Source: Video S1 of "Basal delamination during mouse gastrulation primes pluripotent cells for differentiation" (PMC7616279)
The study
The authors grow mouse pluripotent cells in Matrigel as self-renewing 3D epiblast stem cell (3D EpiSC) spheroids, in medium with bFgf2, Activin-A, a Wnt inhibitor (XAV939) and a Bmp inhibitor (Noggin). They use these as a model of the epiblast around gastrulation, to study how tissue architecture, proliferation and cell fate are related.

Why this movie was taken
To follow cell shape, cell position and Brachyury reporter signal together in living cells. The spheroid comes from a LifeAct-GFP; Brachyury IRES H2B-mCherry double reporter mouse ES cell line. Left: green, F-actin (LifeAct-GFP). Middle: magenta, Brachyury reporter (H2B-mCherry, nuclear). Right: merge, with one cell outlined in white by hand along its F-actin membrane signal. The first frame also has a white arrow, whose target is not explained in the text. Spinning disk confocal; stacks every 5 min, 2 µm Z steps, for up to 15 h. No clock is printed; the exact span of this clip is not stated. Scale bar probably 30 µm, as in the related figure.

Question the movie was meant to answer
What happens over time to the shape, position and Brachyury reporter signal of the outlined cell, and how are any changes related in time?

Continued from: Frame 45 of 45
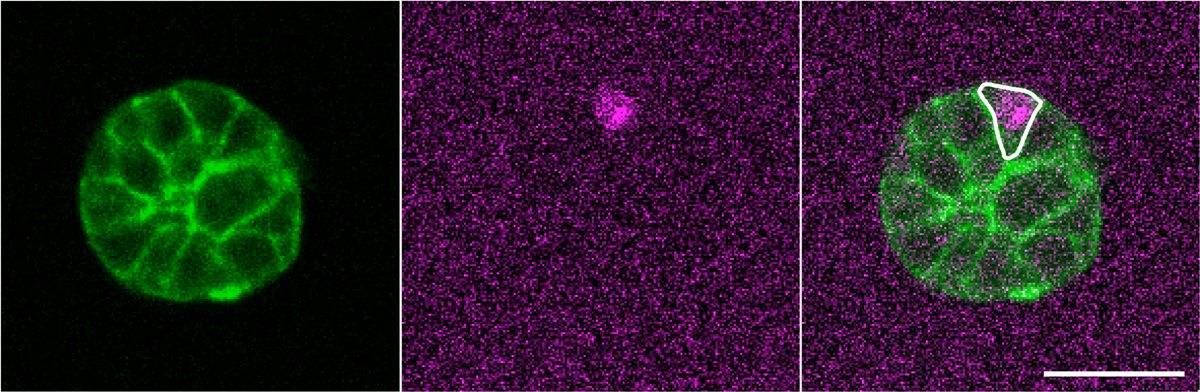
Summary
The spheroid is an epithelial rosette: wedge-shaped epiblast-like cells rest on Matrigel basally and converge on a shared F-actin-rich apical hub. Times assume one frame per 5 min stack (about 3 h 40 min in total); they would be longer if frames were skipped. Lengths assume a 30 µm scale bar. The outlined cell begins as a reporter-negative wedge about 19 µm deep that reaches the hub. H2B-mCherry emerges from the noise in its nucleus at frames 6–7 (25–30 min) and is convincing from frame 8 (35 min), just as its apical contact becomes doubtful; the annotators' arrow at the hub is last shown at frame 7. A thin stalk remains in the outline to frame 10 and is lost at frame 11 (50 min), when the cell shortens to about 15 µm. It is 13–14 µm deep by frame 19 (1.5 h) and nearly round at frame 28 (2 h 15 min). Its reporter stays faint and level to frame 24, strengthens from frame 25 (2 h), dips at frames 29–31, and reaches a plateau from about frame 36 (just under 3 h) at least three times the early level. The cell then changes shape repeatedly while staying basal, and ends tapered again at frame 45. Neighbours round up, and two have probably divided between frames 20 and 22, but the rosette keeps its apical hub.

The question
The movie answers this partly. The outlined cell changes from a hub-reaching wedge (frames 1–7, doubtful at 8–10) to a short, irregular, basal cell (frames 19–38), and its Brachyury reporter goes from undetectable to clear. Faint reporter onset (frames 6–8) and loss of apical contact (frames 8–11) overlap within about 25 min, so their order is not firmly resolved, although faint signal is seen slightly first. Most of the reporter accumulates more than an hour after withdrawal (frames 25–36). Because H2B-mCherry lags transcription, Brachyury transcription probably began before frame 6; some of the rise and the dip probably reflect focus. The sequence resembles early EMT, but the cell never leaves the spheroid. Its taper returns by frame 45, and one plane can't exclude a thin or out-of-plane apical contact. One cell also can't establish whether shape change drives expression or the reverse.

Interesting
1. One cell activates the reporter although the shared medium contains XAV939 and Noggin. In established 3D EpiSC cultures about 6% of cells express primitive streak markers, and 80% of those lie basally without lumen contact (PMC11465143), so this cell may show how that minority arises. The isolation is clear in this plane; why this cell escapes is a guess. Wnt reporters, full volumes and varied XAV939 doses would test it.

2. Reporter-negative neighbours round up, and one after another lies between the reporter cell and the hub from about frame 11. Two round cells are each replaced within one frame interval by two smaller profiles covering about the same area (frames 20–21 and 21–22), which suggests radial divisions. Crowding by rounding and dividing cells could help displace the cell's apex. Confidence is moderate for the divisions, since no furrow is seen, and low for the displacement. A chromatin label in all cells, plus delayed mitotic entry, could test whether withdrawal depends on it.

3. The reporter cell keeps its Matrigel contact while changing shape, and its neighbours keep their hub. Apical release may therefore be separable from basement membrane breakdown and exit. Confidence is moderate for basal retention and low for the mechanism. Live ZO-1 and E-cadherin reporters, laminin staining, integrin blocking and longer 3D tracking would show whether apical junctions are lost first.

